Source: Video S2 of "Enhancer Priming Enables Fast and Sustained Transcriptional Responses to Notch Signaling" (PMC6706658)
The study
The authors use the MS2-MCP system to film nascent transcription in single nuclei of living Drosophila embryos, and ask how enhancers that respond to Notch signalling read that signal in real time.

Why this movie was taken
It is part of the basic description of one Notch-responsive enhancer, from the gene single-minded (sim), in an embryo without added Notch activity. The reporter is the sim enhancer with the even-skipped promoter (peve), 24 MS2 loops and lacZ. MCP-GFP binds the MS2 RNA loops, so a site of active transcription appears as a bright nuclear spot, brighter with more nascent transcripts. His2Av-RFP marks nuclei. Left panel: MCP-GFP in gray. Right panel: MCP-GFP in green and His2Av-RFP in blue. Maximum projection of 29 planes 1 µm apart, 0.36 µm per pixel, 15 s per frame. Anterior is left, imaged from the ventral side. The printed clock (h:min:s) runs from -0:30:00 to 1:08:00; zero is probably the start of nuclear cycle 14 (nc14). The cycle is printed top right. The narrow strip along the top is not explained; it may be a side view.

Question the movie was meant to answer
In which nuclei is the sim reporter transcribed, when, and for how long?

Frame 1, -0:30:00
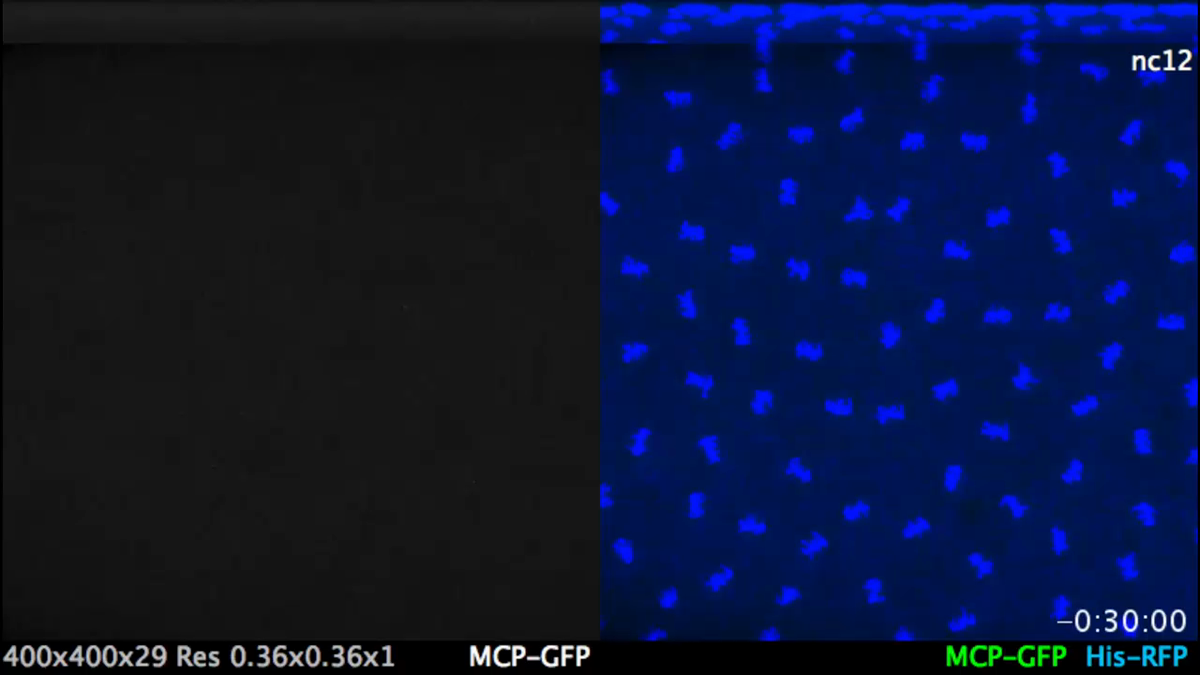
The system is the syncytial Drosophila embryo, where nuclei share one cytoplasm and divide almost together until they pause in nc14 and membranes enclose them as cells. From other work, the Dorsal gradient and Twist prime ventral and lateral nuclei, and Snail represses sim in the mesoderm. Notch, activated by Delta from the mesoderm, then acts through Su(H) to allow sim expression in a single row of mesectoderm cells along each mesodermal border. The reporter asks when each nucleus reads these inputs: polymerases on the gene carry nascent MS2 loops, which gather MCP-GFP into a spot.

At this moment the nuclei are in mitosis, and no reporter transcription is evident. His2Av-RFP marks compact, widely spaced chromosome masses with ragged arms projecting, consistent with late metaphase or early anaphase, at nearly the same stage across the field, as expected when a shared cytoplasm carries the cell-cycle oscillator. With roughly 75 figures in a field about 144 µm wide, this is probably the division leading into nc12 rather than the one ending it. MCP-GFP forms no convincing spots. That fits mitotic chromatin, which is generally transcriptionally silent, so this frame cannot show whether the enhancer would be inactive in interphase at this age.

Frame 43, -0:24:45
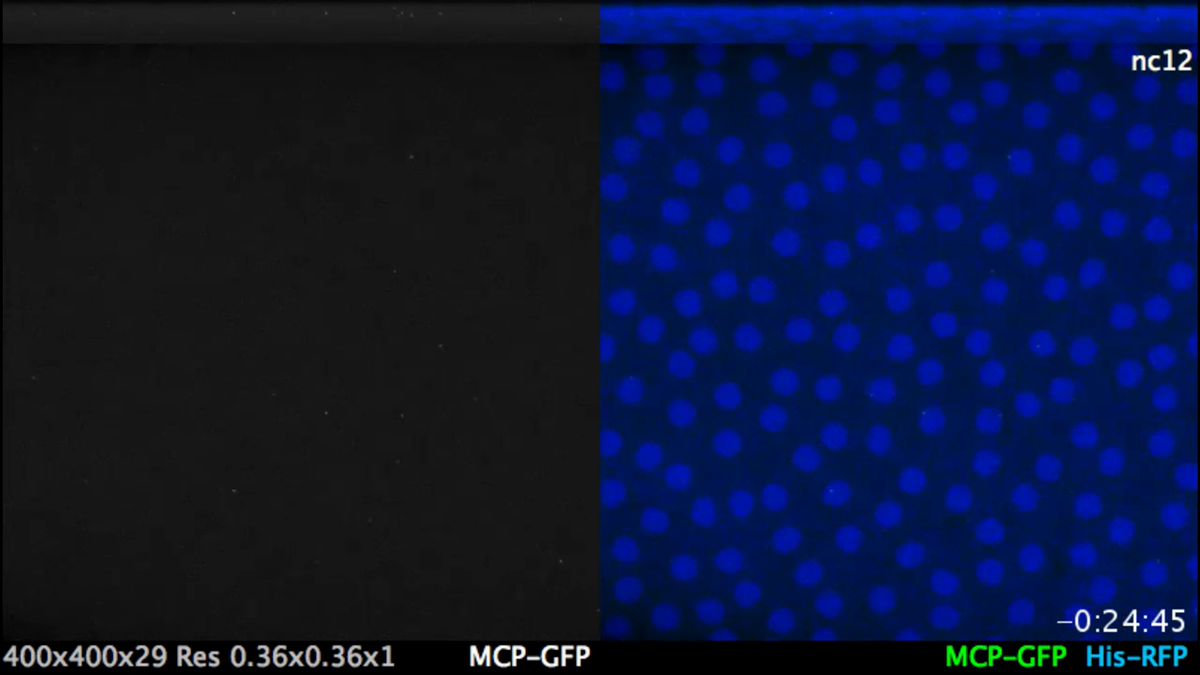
The embryo has completed the division that produces nc12 and returned to interphase, reopening its chromatin to transcription. Within about a minute, sister chromatids separate into paired daughter masses, nearly synchronously across the field. The count roughly doubles, supporting the earlier staging of this as the division into nc12. The daughters then round up, and over the next three to four minutes their His2Av-RFP signal spreads and dims as nuclei swell from about 4 to 6.5 µm across. This is consistent with decondensation and protein import through re-formed envelopes, diluting histone-bound fluorescence over a larger volume.

Roughly ten MCP-GFP puncta appear, mostly in the last minute of this interval. Most lie over nuclei and move with them, although nuclei cover less than a third of the surface, so most probably report real but sparse reporter transcription. A few earlier puncta lie between nuclei and were already present during mitosis; those are more likely MCP-GFP aggregates. The active nuclei are scattered, with no row along a mesodermal border, so this is not the mesectoderm pattern. Most nuclei show no spot despite being in interphase, so open chromatin permits only occasional firing. The enhancer probably lacks Notch input, and maternal Dorsal, early Twist or general activators may be enough for rare events.

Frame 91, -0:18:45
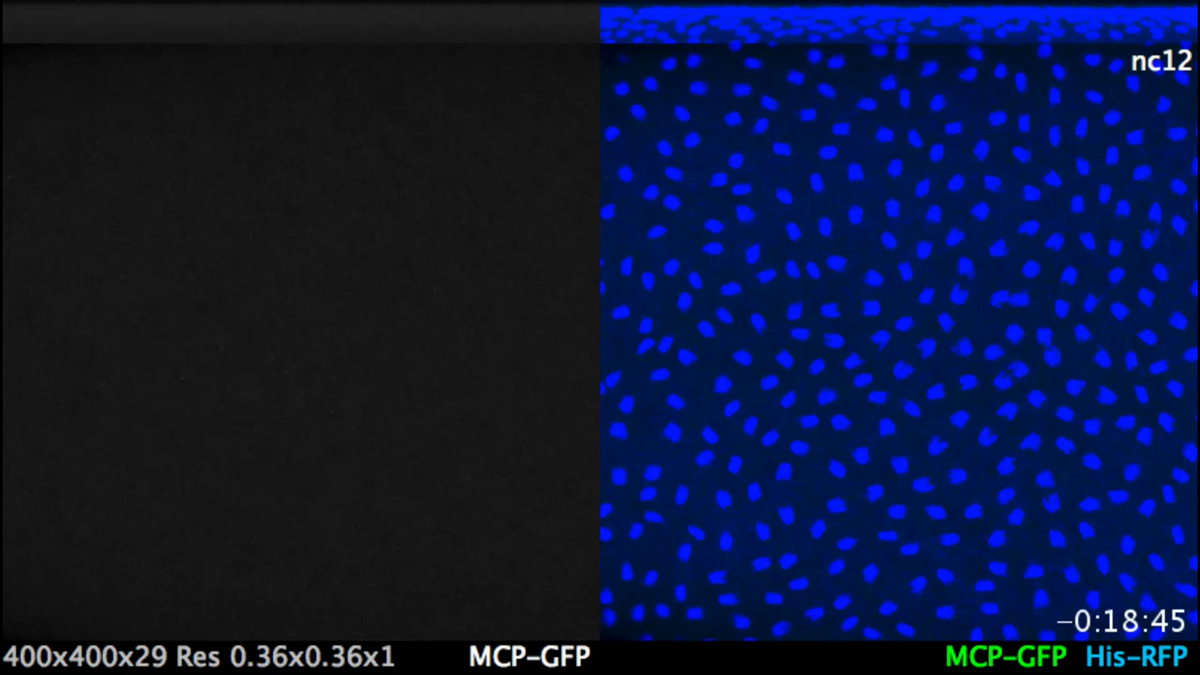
The embryo runs through another nearly synchronous division, ending nc12; although the label still reads nc12, the daughters are the nuclei of nc13. About ten minutes separate matching mitotic stages, in line with known nc12 timing and our earlier staging. Nuclei stay round until about -0:22:45, then condense into clumps within a minute. Anterior nuclei lead, suggesting a travelling mitotic wave, which other work attributes to Cdk1 activity spreading through the shared cytoplasm. Chromosomes are compacted on spindles by -0:20:45, and sister sets have separated by -0:18:45, roughly doubling the number of masses. His2Av-RFP brightens as chromatin packs into less volume.

Sparse reporter transcription peaks at about -0:24:00, when roughly a dozen bright MCP-GFP spots mark well under a tenth of the nuclei. Most stay with the same nucleus for one to four minutes. They dwindle from about -0:23:00 and the last are gone by about -0:21:30, as chromosomes condense, consistent with mitosis shutting off transcription; the earliest losses precede visible condensation, so some bursts also end on their own. Nc12 ends with no mesectoderm row. The enhancer can therefore fire occasionally before any mesectoderm pattern exists; patterned Notch input is probably still missing, though the short interphase also limits transcript build-up.

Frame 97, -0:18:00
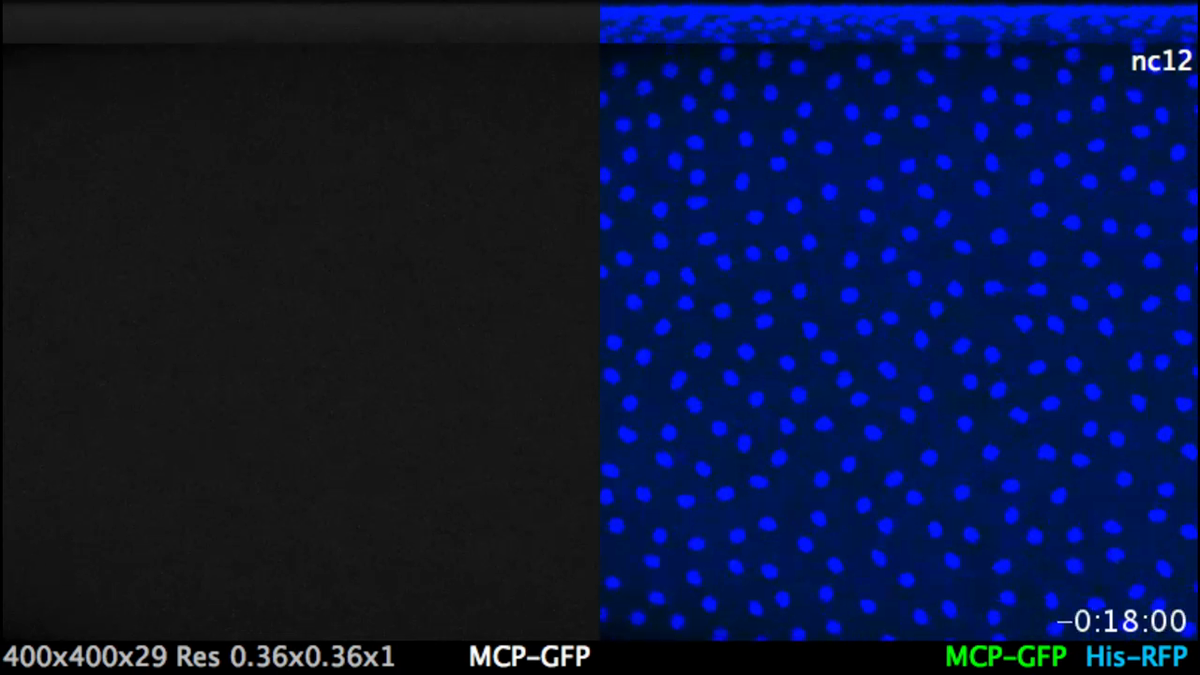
The embryo is finishing the nc12 division: its daughter chromosome sets pass through telophase and begin rebuilding nc13 nuclei. Elongated, frayed masses round into compact, evenly spaced ones within 45 s, but remain small and bright in His2Av-RFP, so decondensation has barely begun.

The shared cortex also moves. Neighbouring nuclei drift together: those toward the anterior travel several micrometres anteriorly, those toward the posterior move about 3-4 µm the opposite way, and those in the middle shift less. The array thus stretches mainly along the anterior-posterior axis, leaving wider gaps and fewer nuclei in view, because some leave the field rather than disappear. Elongating spindles pushing neighbours apart and actomyosin-driven cytoplasmic flow, both implicated in post-mitotic nuclear displacement in other work, could contribute; embryo or stage movement would not carry the two ends in opposite directions.

No MCP-GFP spots appear, as expected while chromatin remains compact; this says nothing yet about Notch input in nc13.

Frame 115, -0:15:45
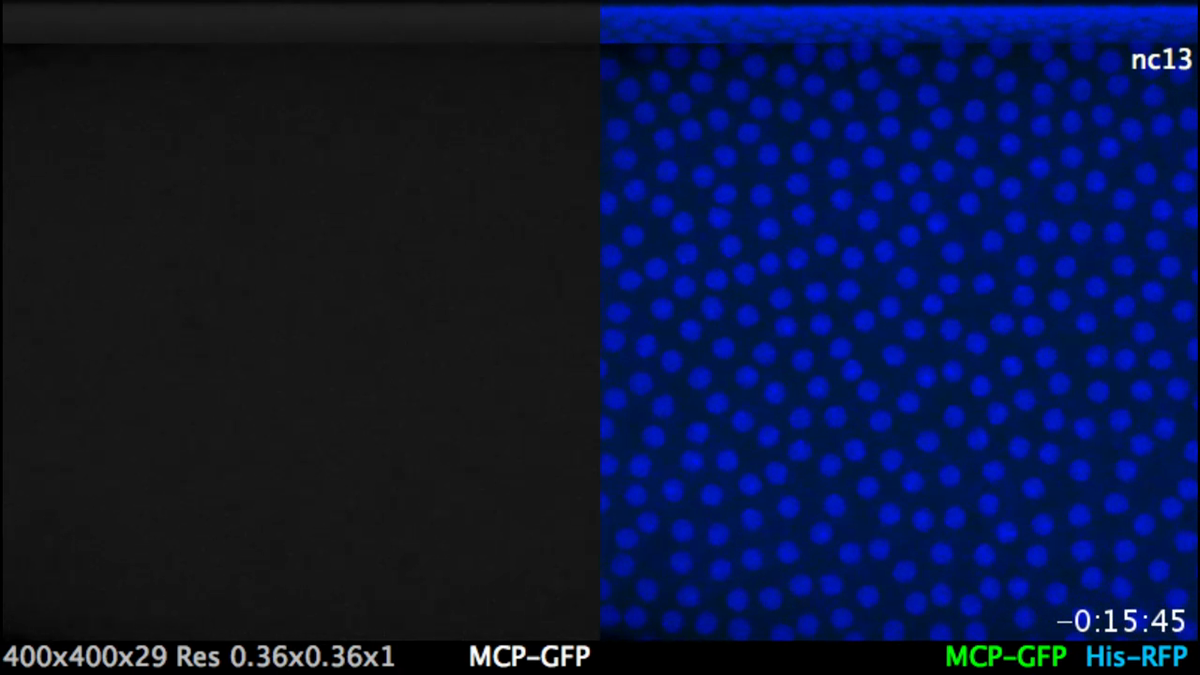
The embryo enters nc13 interphase: its nuclei swell and decondense without any visible reporter transcription. His2Av-RFP masses become round nuclei, about a third wider (roughly 3.9 to 5.2 µm) and clearly dimmer, changing most between -0:17:00 and -0:16:00. As in nc12, this fits envelope re-formation, nuclear import and chromatin spreading, nearly synchronous across the field.

The stretched nuclear array also relaxes. Nuclei toward the posterior move about 7 µm anteriorly and those toward the anterior move about 6 µm posteriorly, while the middle hardly shifts; spacing tightens and more nuclei re-enter the field with no new division. The earlier spreading was therefore largely reversible and did not reflect lost nuclei. Back-and-forth movement after syncytial mitoses is known from other work; here, elastic recoil of the cortex and its cytoskeleton, or returning cytoplasmic flow, probably restores spacing. Whole-embryo drift would not bring the two ends toward each other.

MCP-GFP still forms no spots. With nuclei only just reopened, polymerases have had little time to build detectable nascent RNA, so this absence does not yet test Notch input in nc13.

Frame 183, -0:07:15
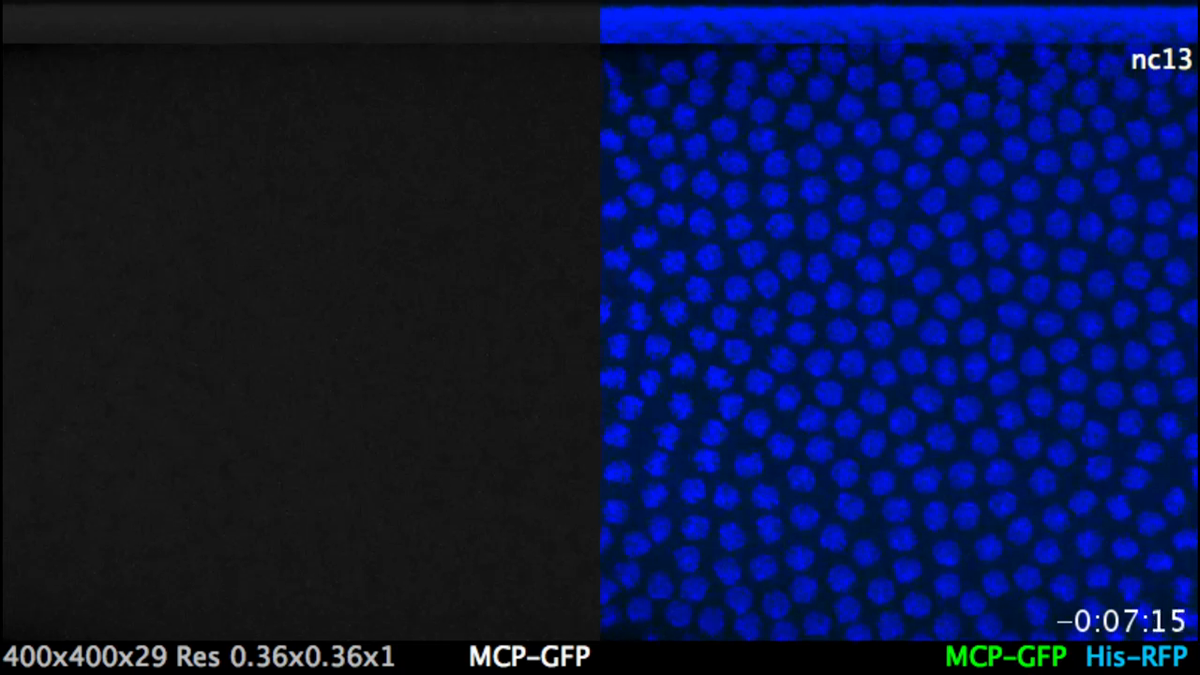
The embryo fires the reporter only sporadically during nc13 interphase, never in a pattern, and now enters the last syncytial division. Nuclei keep swelling until about -0:10:30, then chromatin turns grainy by -0:08:30. At -0:07:15 anterior nuclei carry lumpy, brighter His2Av-RFP masses, while those further posterior remain rounder and smoother. Condensation thus again starts anteriorly, as in nc12, consistent with a Cdk1 wave.

Several MCP-GFP spots appear together at about -0:15:15, again three to four minutes after anaphase, as in nc12. About ten are followed for one to three minutes, many over nuclei, so they are probably brief bursts of transcription rather than free aggregates. Most are gone by about -0:12:00 and the last faint one by about -0:10:45, well before condensation, so mitosis did not silence them.

The scattered firing shows that the reporter and its promoter can work at this age, so the lack of a mesectoderm row is informative: the enhancer probably lacks effective Notch input, plausibly because membranes do not yet separate Delta-sending mesoderm from its neighbours. General activators such as Dorsal, Twist or Zelda could drive the rare bursts; why those bursts stop early is not shown here.

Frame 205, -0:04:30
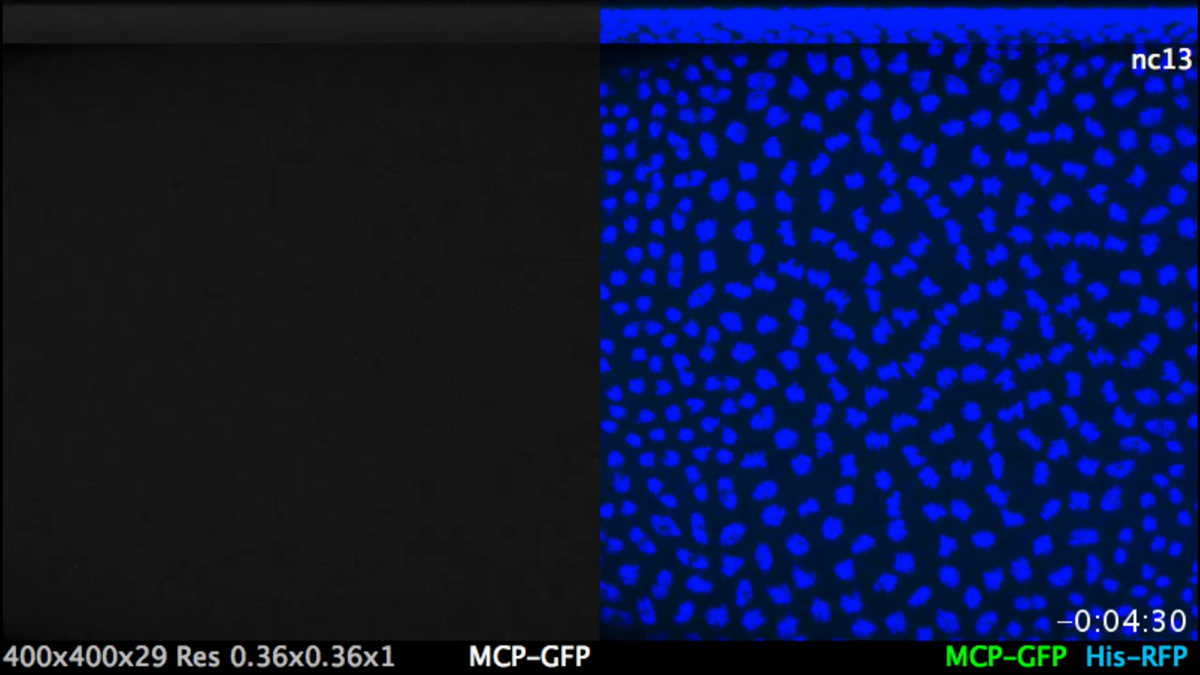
The embryo carries out its last synchronous syncytial division, the one that produces nc14 nuclei. Chromosomes compact first in the anterior, while nuclei in the middle stay rounder until about -0:06:30. By -0:06:00 nearly all form ragged masses that change little for a minute, consistent with metaphase, as spindle attachments are completed before sisters can part. Anterior sister sets then separate by -0:04:30 into small paired masses, whereas most central nuclei remain undivided. Some at the posterior margin also appear to be separating, so mitotic waves may be converging from both ends rather than crossing only from the anterior. Daughters separate within the cortical plane, keeping both at the surface.

About 14 minutes have passed since the previous anaphase, against about 10 for nc12. Other work attributes this lengthening to Chk1 slowing Cdk1 activation.

MCP-GFP forms no spots, but mitotic chromatin would prevent transcription whatever the Notch input. The informative test begins once nc14 nuclei reopen.

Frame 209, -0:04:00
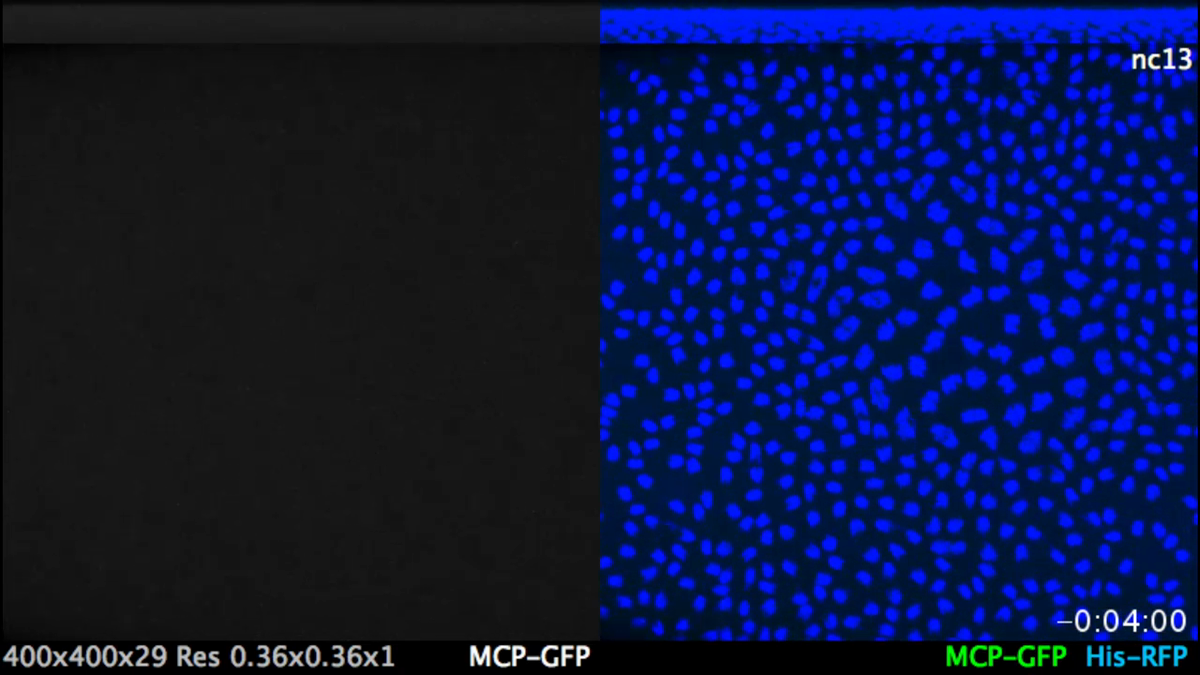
The embryo is sweeping anaphase inward across the cortex, so the last nuclei still undivided lie in a patch near the middle of the imaged ventral surface. The anterior front advances roughly 25 µm in 30 s, while nuclei on both sides of the patch and those toward the posterior also divide. This supports converging mitotic waves, and the last note's two-ended picture should be extended to fronts from the sides as well.

At the front, single ragged chromosome masses stretch into paired bars, then become smaller, compact daughter masses, often within 15-30 s. From other work, APC/C triggers this step by releasing separase, which cleaves the cohesin holding sisters together. Its timing probably follows the earlier wave of Cdk1 activity; why this patch lags is unclear from this movie.

MCP-GFP still forms no spots. Nuclei outside the patch enter nc14 with a slight head start, so reporter onset should be compared with each nucleus's own division time.

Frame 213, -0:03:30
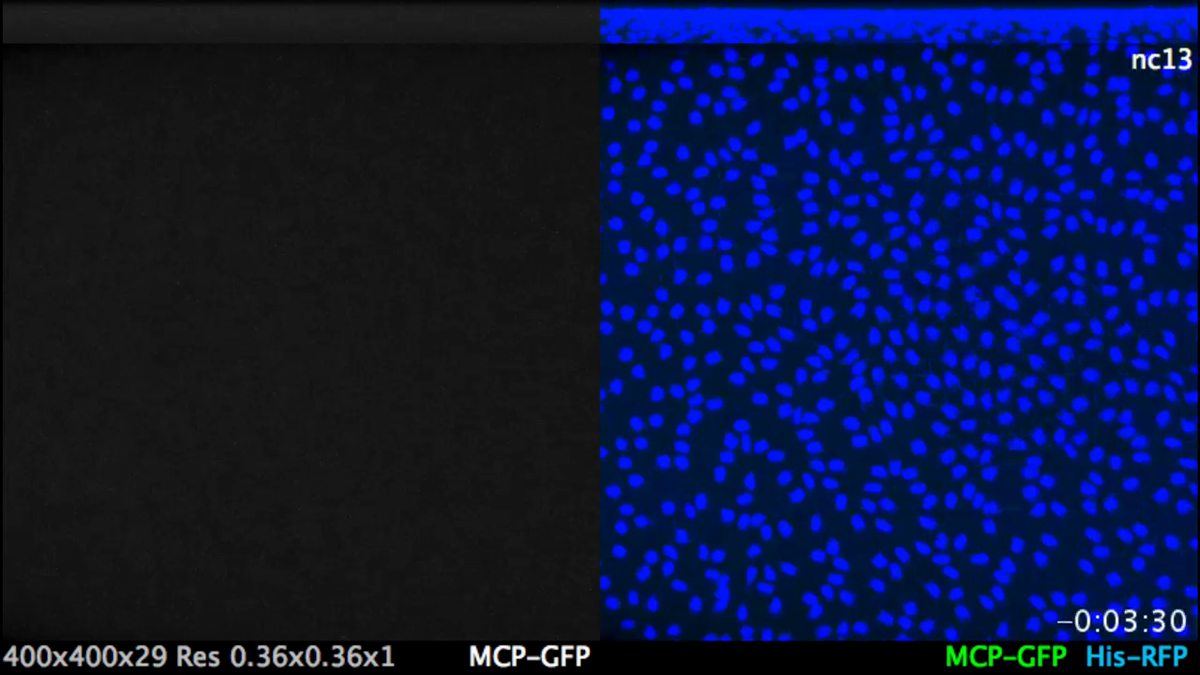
The embryo completes its last syncytial division as the lagging central nuclei separate their chromosomes, so nearly every nucleus in view now belongs to nc14, although the label still reads nc13. At -0:03:45 many nuclei in the patch carry split, paired bars in anaphase; 15 s later almost all are compact daughter masses, and only a few pairs remain joined. The patch therefore closes within about 30 s, and first and last anaphases differ by roughly a minute. That head start is small beside the long nc14 interphase, so division timing alone could explain only small differences in reporter onset.

Nuclei that divided earlier, anteriorly and laterally, become more widely spaced, with irregular gaps, while the last daughters stay crowded. This resembles the spreading after the nc12 division. Elongating anaphase spindles probably push neighbours apart, perhaps with cortical flow, each region spreading after its own anaphase.

MCP-GFP still forms no spots, as expected of compact telophase chromatin.

